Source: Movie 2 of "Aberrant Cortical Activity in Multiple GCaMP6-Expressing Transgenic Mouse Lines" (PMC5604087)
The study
The authors compare neural activity, measured with electrodes and with imaging, across many transgenic mouse lines that express GCaMP6 calcium sensors, in several laboratories.

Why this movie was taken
It is an example widefield recording from one Emx1-Cre;Camk2a-tTA;Ai93 mouse, which expresses GCaMP6f in excitatory neurons (brighter when calcium rises). Imaged through the intact, cleared skull at 35 Hz. A: fluorescence change (df/f) across the dorsal surface of the brain; colour bar about -0.3 to 0.3, black is zero, red/yellow up, blue/cyan down; four coloured dots mark single pixels. B: top, velocity of a rubber wheel under the forepaws; below, df/f traces from the four pixels in matching colours, from 15 s before to 15 s after the current frame (dashed line). Red points mark peaks picked out by the authors' event detection. C: two camera views of the mouse, the face and an eye (inset). Plays at half real time; no clock or length scale. df/f scaling differs between the paper's movies.

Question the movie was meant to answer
What does activity across the dorsal cortex look like in this mouse, in size, duration and spatial extent, alongside its movements?

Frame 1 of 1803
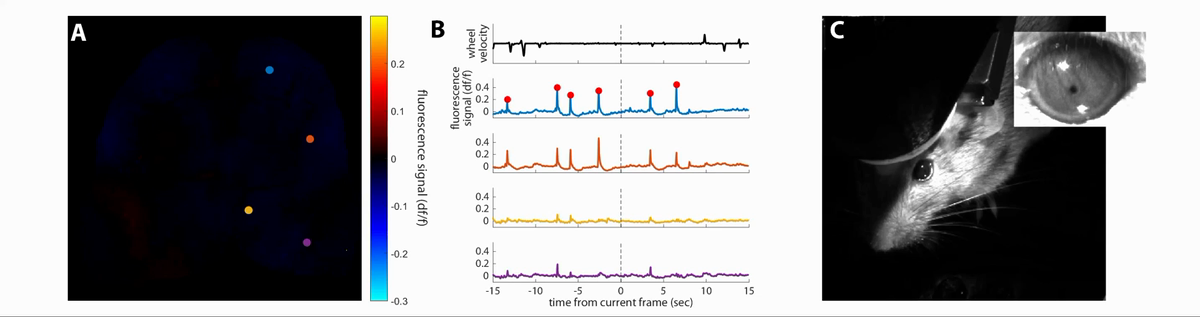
The dorsal cortex of a head-fixed mouse is filmed through its cleared skull. Excitatory neurons carry GCaMP6f, so each pixel pools calcium entry from the dendrites, axons and somata of many cells, weighted toward superficial layers. When many neurons fire together, calcium enters within milliseconds and the sensor decays over a few hundred, so a tall, narrow transient implies a synchronous burst. In awake mice, cortical activity usually varies with movement and arousal, which is why wheel, face and eye are recorded too.

Right now the cortex is between bursts: nearly the whole surface sits at or just below baseline, apart from a faint rise toward one posterolateral edge (taking frontal as up). The last large burst was about 2.5 s ago, and the slight dip after such events may reflect reduced firing or, without blood-signal correction, haemodynamics. The mouse's eye is open with a small pupil, suggesting low arousal unless the lighting constricts it, and the wheel is still.

The frontal and lateral sites show brief events of roughly 0.2–0.45 df/f, far weaker at the posteromedial site and modest at the posterolateral one. Several occur without wheel movement, so paw movement alone cannot explain them. They could be epileptiform-like discharges or unusually strong normal activity; their spread should help separate these.

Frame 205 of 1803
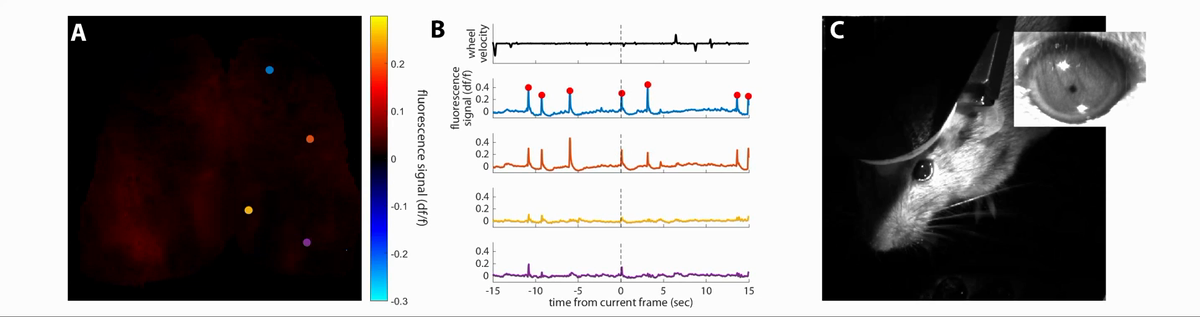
The cortex moves through weaker, regional activity and is now at the foot of a sharp burst. About 2.3 s ago, the frontal and lateral cortex of both hemispheres rose together to about 0.05 df/f, near 0.1 at the hottest points, while the posteromedial cortex stayed at baseline. About 0.6 s earlier, the rise was mostly in one hemisphere, and about 0.6 s later it had largely faded. It probably reflects ordinary coordinated activity, with callosal or shared thalamic input aligning the two sides, and the authors' detection did not mark it.

The present weak rise is broader, covering midline and posterior cortex while the frontal site is still near baseline. The traces place the peak within about 0.1 s, near 0.3 df/f frontally and about 0.15 posterolaterally, far steeper than the earlier frontal wave. Such synchrony suggests a separate class of event, though one onset cannot locate its origin. The pupil stays small, and the wheel shows at most a tiny deflection around the burst, so overt running is not driving it.

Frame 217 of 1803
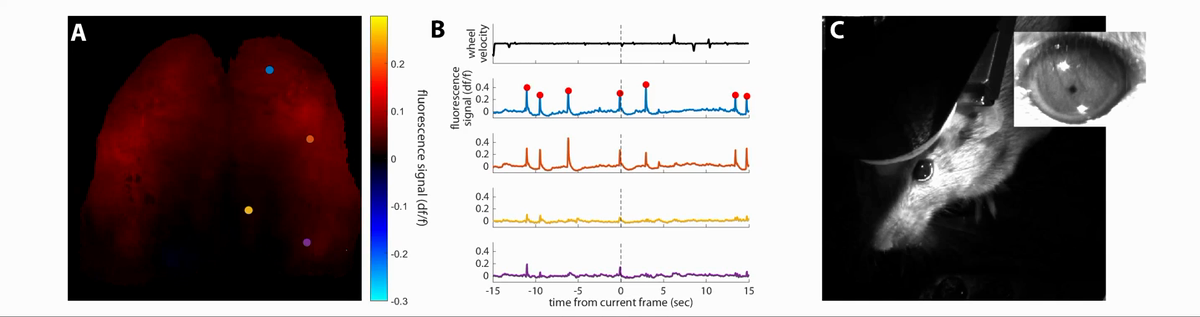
The cortex discharges in a synchronous, bilateral burst and has largely recovered within about 0.2 s. Within roughly 50 ms, excitatory neurons in frontal and lateral cortex of both hemispheres reach about 0.3 df/f, while posteromedial cortex stays weak. By about 0.13 s the frontal peak has fallen by around half as a posterolateral patch in one hemisphere brightens to about 0.14, suggesting spread backward along cortico-cortical connections or later recruitment by shared input. Now a residue of about 0.05 remains, mostly frontal and lateral, probably sensor decay after firing has stopped.

The faint midline and posterior rise before the burst did not predict its pattern, so I would not treat it as the origin.

The face is quiet just before the burst; the whiskers shift and the snout changes outline as it rises, so a facial twitch or whisk accompanies it, and the tiny wheel deflection comes just after. The burst may drive that movement, though a common drive is possible. The speed and strength fit an epileptiform-like discharge, but imaging alone cannot establish it.

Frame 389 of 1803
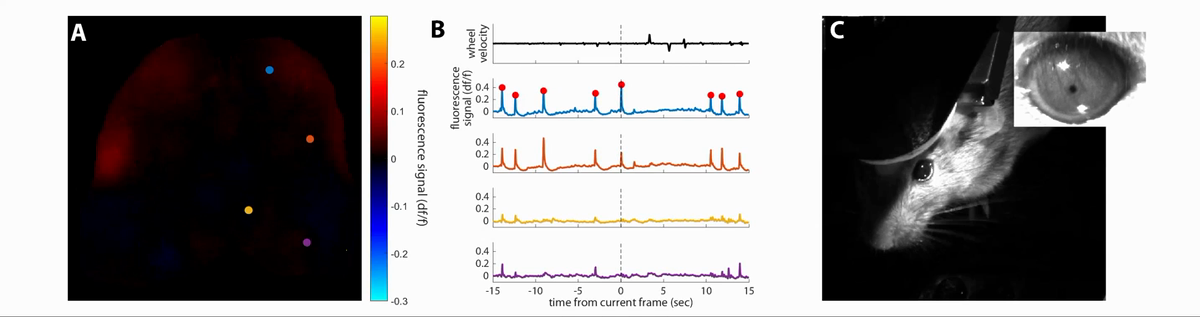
The cortex has passed through a slow trough after the last burst, recovered, and is now at the foot of another. About 0.5 s after the burst, frontal and lateral cortex dips below baseline; by 1 s nearly the whole surface is negative, to about -0.05 df/f frontally and laterally and -0.02 posteromedially, and by 2 s it is back near zero. Posteromedial cortex dips too, although it barely joined the burst. That reach and delay fit increased blood absorbing light, though a cortex-wide drop in firing could contribute. Small posterior and lateral patches come and go without becoming bursts.

Excitatory neurons now begin rising in anterolateral cortex of both hemispheres, most strongly at one lateral edge, while the frontal site lags. The traces show this burst peaking at about 0.45 at the frontal site but only 0.2 at the lateral site, with almost nothing posteriorly, so bursts vary in spread. The wheel is nearly still and the pupil small.

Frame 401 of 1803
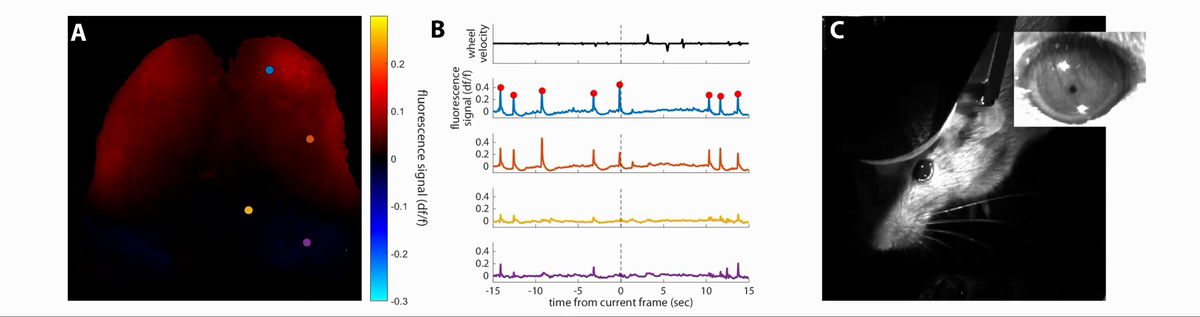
The cortex completes another bilateral burst, this time confined mostly to its frontal and lateral parts. Within about 30 ms, excitatory neurons in frontal and far-lateral cortex of both hemispheres rise to about 0.3 df/f or more. The lateral edge brightened first, but this tiny lead cannot establish an origin. That edge greatly exceeds the 0.2 reached at the lateral site, so recruitment is uneven within lateral cortex.

By about 0.13 s the burst is fading, with a stronger remnant in one frontal lobe; by 0.2 s only about 0.05 remains. Posterior cortex never joins strongly and sits slightly below baseline, so the posterolateral brightening of the previous burst is not obligatory. Shared callosal or subcortical input could align the hemispheres.

The whiskers and snout shift as the burst rises, again linking a burst to facial movement, while the wheel stays still. Wheel movements 3–7 s later have no matching frontal burst, so paw movement and bursts separate both ways. The unchanged pupil gives no sign of arousal.

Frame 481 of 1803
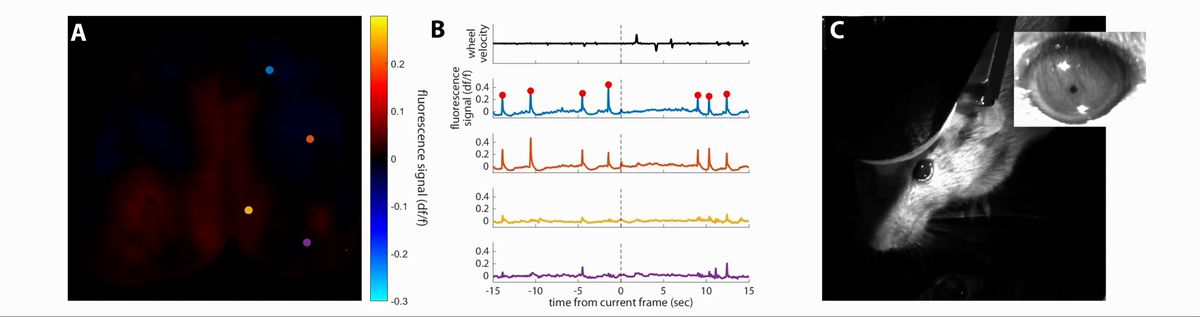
The cortex goes through another post-burst trough over about 1.3 s, then activity returns from the back and along the midline. The burst signal is gone within roughly 0.2 s, and frontal and lateral cortex falls below baseline by about 0.45 s, staying near -0.04 df/f until about 1 s. The trough is deepest where the burst was strongest, but also reaches posterior cortex of one hemisphere, which barely took part. That still allows both a local pause in firing and a spreading blood response.

At about 1 s, excitatory neurons in posterior cortex brighten weakly, mainly in one hemisphere. At about 1.2 s the anterolateral margins of both hemispheres flash out of the trough, to about 0.08 on the stronger side and 0.04 on the other, and are gone within about 0.07 s. This is burst-like in layout and speed but far smaller, so frontal and lateral circuits can probably synchronise partially without a full discharge. Now a weak rise runs along both sides of the midline, probably retrosplenial to medial frontal cortex, while frontal and lateral sites are nearly recovered. The whiskers and snout have shifted with the wheel still, so this rise may relate to whisking. The lateral trace shows only a small, undetected transient starting here, so facial movement need not accompany a large burst.

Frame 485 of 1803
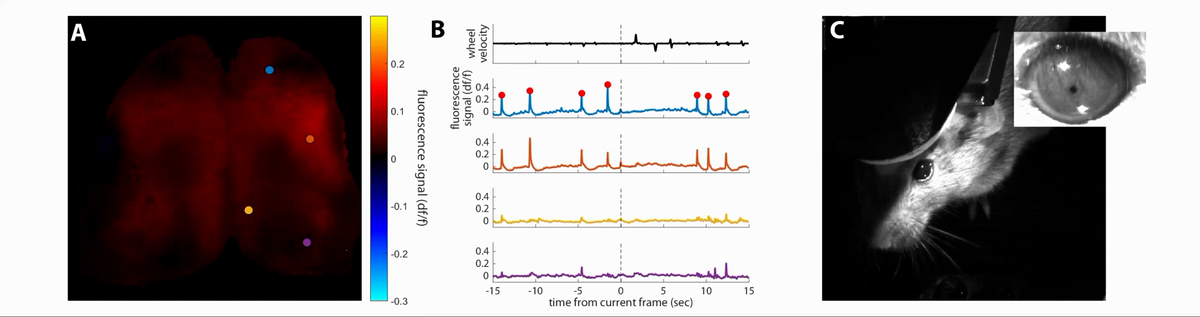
Excitatory neurons in lateral cortex switch from slightly below baseline to a weak, fast transient within roughly 0.07 s, just as the mouse moves its whiskers and snout again. The rise reaches about 0.1 df/f around and in front of the lateral site, mostly in one hemisphere. The other hemisphere and the frontal cortex rise less, and a central patch behind the active band stays near baseline.

This area probably includes face or whisker somatosensory cortex, so sensory feedback from the moving whiskers, or a movement-related signal, could drive it. The change is too quick for the two to be put in order. The earlier midline and posterior activity continues at a low level, so the lateral rise adds to it rather than replacing it.

The traces show this event peaking now, far smaller than the bursts and missed by detection at the frontal site. Its one-sided bias and small size suggest ordinary sensorimotor activity rather than a burst. The wheel is still and the pupil unchanged.

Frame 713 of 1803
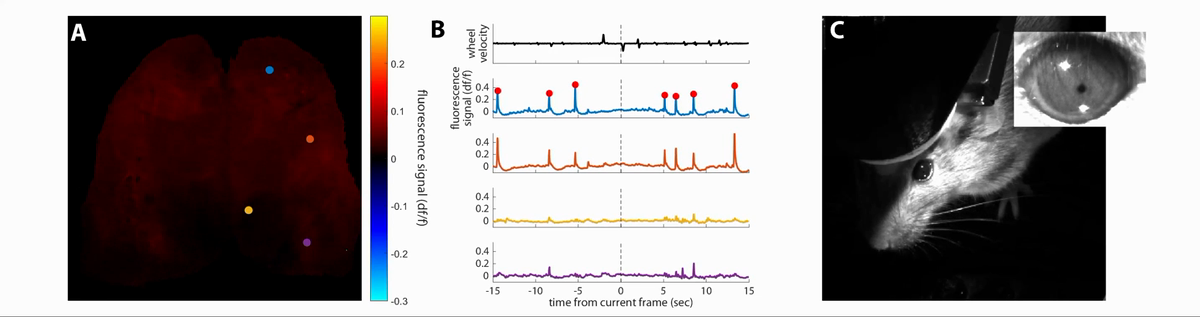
Excitatory neurons stay in the low-amplitude regime for nearly 4 s, with no burst even when the mouse moves its paws. The whisking-linked lateral rise is gone within about 0.2 s, leaving patchy activity near baseline. Around the first clear wheel deflection, about 1.8 s after that rise, paired patches brighten to roughly 0.03–0.06 df/f in central-lateral and posterior cortex of both hemispheres, while the frontal site stays near zero. A forepaw is in view by then, so the central patches probably include limb somatosensory cortex responding to movement or touch; the posterior patches suggest wider, movement-related input.

About 0.6 s later that pattern has faded, outlasted by a small posterolateral patch. Over the next 1.3 s a faint rise of about 0.03 spreads over frontal and lateral cortex, at first patchy and stronger in one hemisphere, then more even, leaving posteromedial cortex near baseline. Its slowness suggests altered tonic activity or a blood-signal change, not a synchronous discharge. The next, opposite wheel movement is only beginning. The pupil widens by about a fifth in diameter around the first wheel deflection and is only partly back, so arousal probably rose modestly. This directly supports separating paw movement from bursts.

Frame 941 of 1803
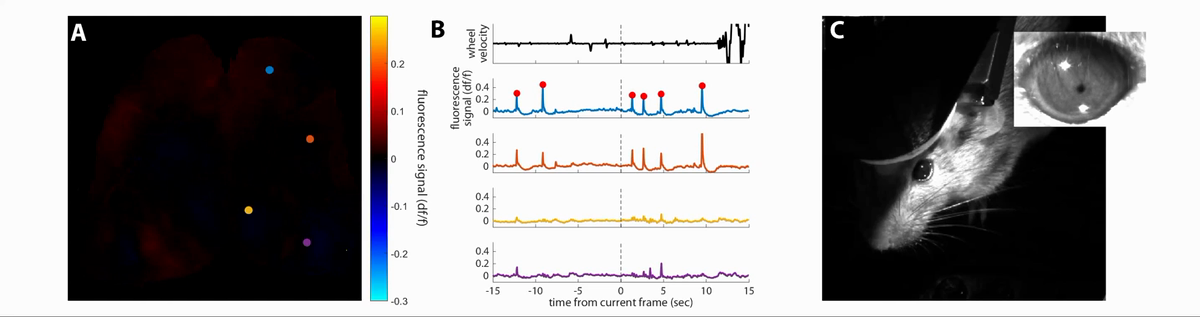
Excitatory neurons stay out of burst mode for another 3.8 s, and wheel movement again brings paired central activity. Within about 0.2 s, as the wheel deflects and a forepaw reaches out, central cortex of both hemispheres rises to about 0.06 df/f, twice its earlier level. This repeats the response to the first deflection, so it probably includes limb somatosensory or motor cortex. It weakens over the next half second.

By about 1 s, frontal and lateral patches near 0.1 appear mainly in one hemisphere; by 1.8 s the strongest patch is at the opposite hemisphere's lateral edge, and within 0.07 s both sides are active. These shifting patches are probably sensorimotor, and the last comes just before a third small wheel deflection, during which central cortex brightens again on both sides. All this fades within about 0.6 s, leaving weak frontal activity and slightly negative posterior cortex.

The traces show roughly 10 s between bursts here, then three within about 3.5 s, so timing is irregular rather than clock-like. The pupil narrows slowly from its mild dilation, so arousal may be ebbing before that cluster, although one sequence cannot show that this permits bursts.

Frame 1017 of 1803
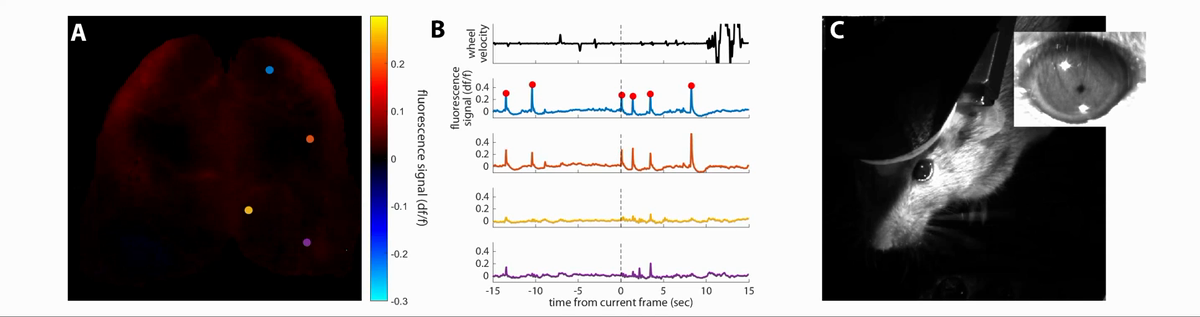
Excitatory neurons shift over about 1.3 s from broad, weak activity to the foot of the first burst in the cluster. At about 0.13 s one hemisphere's frontal and anterolateral cortex rises briefly, and by 0.3 s most of the cortex sits slightly above baseline. Stronger patches, about 0.04–0.08 df/f, then appear in turn: in front of the lateral site at about 0.6 s, behind it at the lateral edge by 0.85 s, and in the opposite hemisphere's lateral cortex by about 1.05 s. These probably reflect ordinary sensorimotor processing, since the whiskers have already changed position by about 0.4 s.

Now the anterior and lateral margins of both hemispheres rise together, while central patches fall toward zero. This resembles the preceding burst's anterolateral onset, and the burst does not simply grow from the latest one-sided patch, though broader excitability could have helped. The traces put the peak within about 0.1 s, near 0.3 frontally and laterally. The whiskers are already blurred and the snout altered, so facial movement is visible before the peak, leaving causality open. The wheel is nearly still and the pupil small.

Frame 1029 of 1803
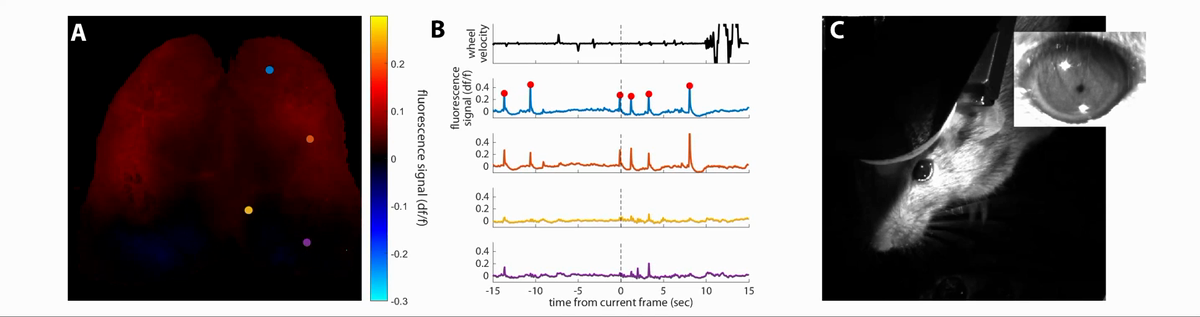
The cortex fires the first burst of the cluster, and its calcium signal has mostly decayed within about 0.2 s. By roughly 0.07 s, excitatory neurons in frontal and lateral cortex of both hemispheres reach about 0.2–0.25 df/f, strongest in one lateral region, while paramedian cortex lags. About 0.03 s later the hot spots have dimmed and the paramedian strips have brightened slightly, so activity probably spreads weakly toward the midline, though scattered light could contribute. Only about 0.05 now remains.

Posterior cortex again stays out. Its slight dip was present in one hemisphere before the burst and has since widened modestly, so the burst cannot have caused all of it.

The whiskers fan out and shift during the burst, as in earlier ones, with wheel and pupil nearly unchanged. The traces place another burst of similar size about 1.2 s ahead, before the usual slow trough would have fully recovered. The trough therefore does not prevent synchronous firing, which argues against deep, lasting neuronal suppression and leaves a blood contribution plausible.

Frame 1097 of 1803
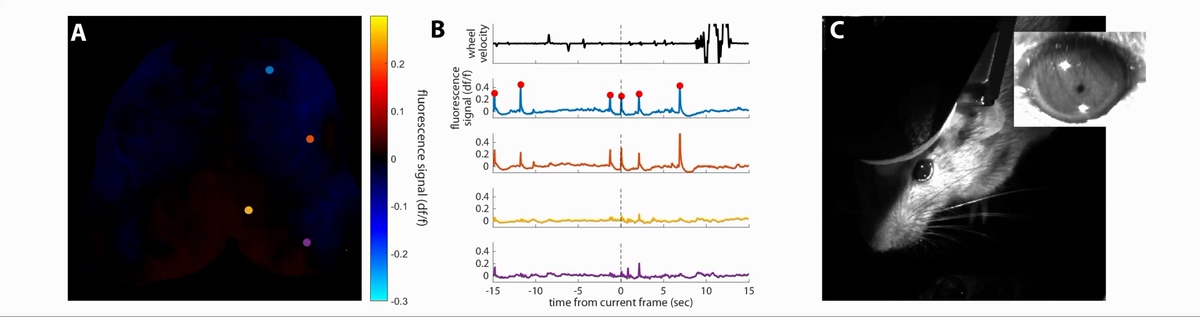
Frontal and lateral cortex passes through a post-burst trough while posteromedial cortex stays weakly active, and it is now climbing toward the second burst of the cluster. At about 0.13 s, as the frontal signal decays, excitatory neurons along the midline and in posteromedial cortex rise briefly to about 0.04–0.05 df/f. Because this area was near zero at the end of the burst, it is a fresh, small posterior event rather than residue. By 0.4 s frontal and lateral cortex of both hemispheres is negative, and it stays near -0.05 df/f until about 0.95 s. Posteromedial cortex remains slightly above baseline, with small paired posterolateral patches appearing briefly at about 0.6 s.

This trough matches the burst's territory better than the earlier, wider ones did. With its early onset, that favours a local pause in firing, probably inhibition or afterhyperpolarisation, though added blood absorption remains possible.

Within the last 0.1 s the negative signal lifts quickly, probably because renewed excitatory firing is adding to it. The traces peak almost immediately, so this burst starts from below baseline. The whiskers have shifted again; wheel and pupil stay nearly unchanged.

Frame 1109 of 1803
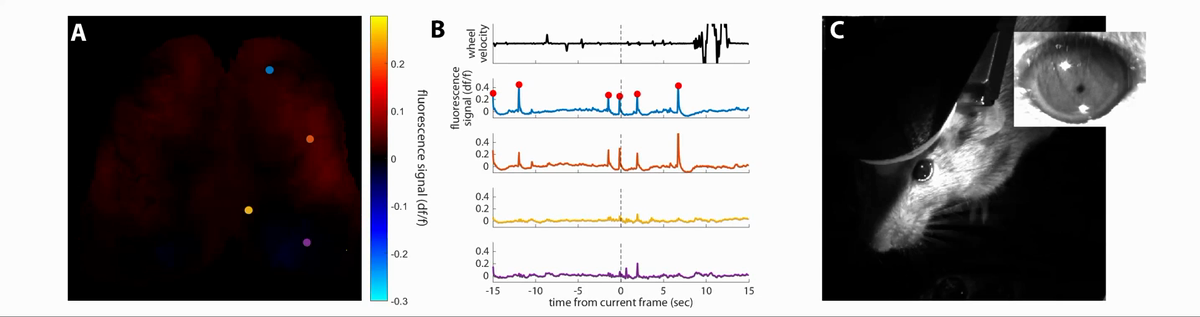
The cortex fires the second burst of the cluster from below baseline, and its calcium signal has nearly gone within about 0.2 s. By roughly 0.07 s, excitatory neurons in frontal and lateral cortex of both hemispheres reach about 0.2–0.3 df/f, strongest anterolaterally in one hemisphere. About 0.03 s later these areas have dimmed, while the other hemisphere's posterolateral cortex and the posterior strips beside the midline have brightened. This suggests brief backward recruitment, through cortico-cortical connections or delayed shared input, whereas posterior cortex stayed out of the previous burst. Its slightly raised activity beforehand may have helped, but that is a guess.

The frontal peak nearly matches the first burst's, so whatever produces the trough leaves neurons able to discharge strongly together. Any pause in firing is therefore readily overcome.

Only a weak frontal and lateral residue remains, with paired posterolateral patches just below baseline. The whiskers fan and shift again during the burst, while the wheel and pupil stay nearly unchanged.

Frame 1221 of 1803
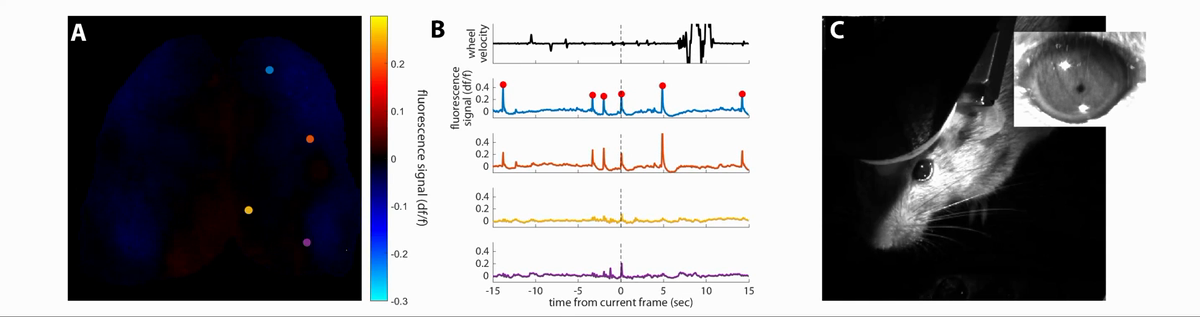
The cortex sinks into a trough after the second burst, posterior excitatory neurons break through it on their own, and the third burst of the cluster is now starting. At about 0.13 s a weak rise lingers along the midline and posteromedially; by about 0.3 s nearly the whole surface is negative, and by 0.6 s it is near -0.05 df/f, including posterior cortex, which the burst had reached. This again fits the trough following the burst's territory, through local inhibition or blood absorption.

At about 0.7 s posterior cortex then fires its own synchronous event: within 0.07 s posterolateral patches in both hemispheres jump from below baseline to about 0.06–0.12, and posteromedial cortex joins at about 0.04, while frontal and lateral cortex stays near -0.05. It is mostly gone 0.07 s later. Its speed and symmetry resemble a small burst confined to probable visual and retrosplenial areas, so posterior circuits can synchronise separately; the frontal detection misses it. Weak posteromedial activity returns by 0.95 s and fades by 1.3 s, and a shallow, near-global dip returns by 1.6 s.

Weak rises now appear along the midline, in one posteromedial area and in a small lateral patch. The traces peak almost immediately, this time including about 0.2 posterolaterally, so this burst reaches further back. The snout and whiskers shift again, while wheel and pupil barely change.

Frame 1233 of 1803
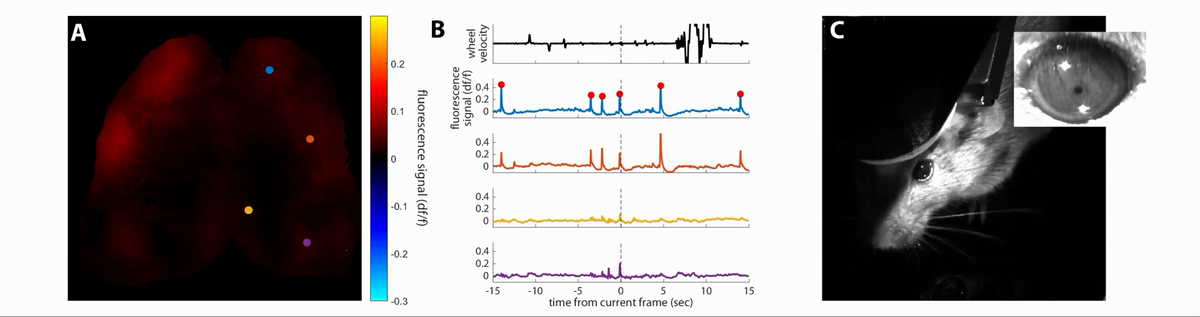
The cortex fires the third burst of the cluster, and this one recruits nearly the whole dorsal surface, including posterior cortex. Within about 0.03 s, excitatory neurons in frontal and anterolateral cortex of one hemisphere pass 0.3 df/f, with weaker frontal and lateral activity opposite, while posterior cortex lags. By about 0.13 s the hot spots have shrunk and posterolateral and posteromedial cortex of both hemispheres has risen, to about 0.2 and 0.1. This again suggests front-to-back recruitment, through cortico-cortical connections or delayed shared input.

The preceding midline, posteromedial and small lateral patches were not where the burst became strongest, so they probably did not seed it. By 0.2 s only a residue below 0.1 remains, mainly where the burst was strongest. Most of the fall appears within 0.03 s, faster than GCaMP6f normally decays, so uneven video timing may exaggerate it.

The whiskers and snout move during the burst, while the pupil stays small and the wheel is nearly still.

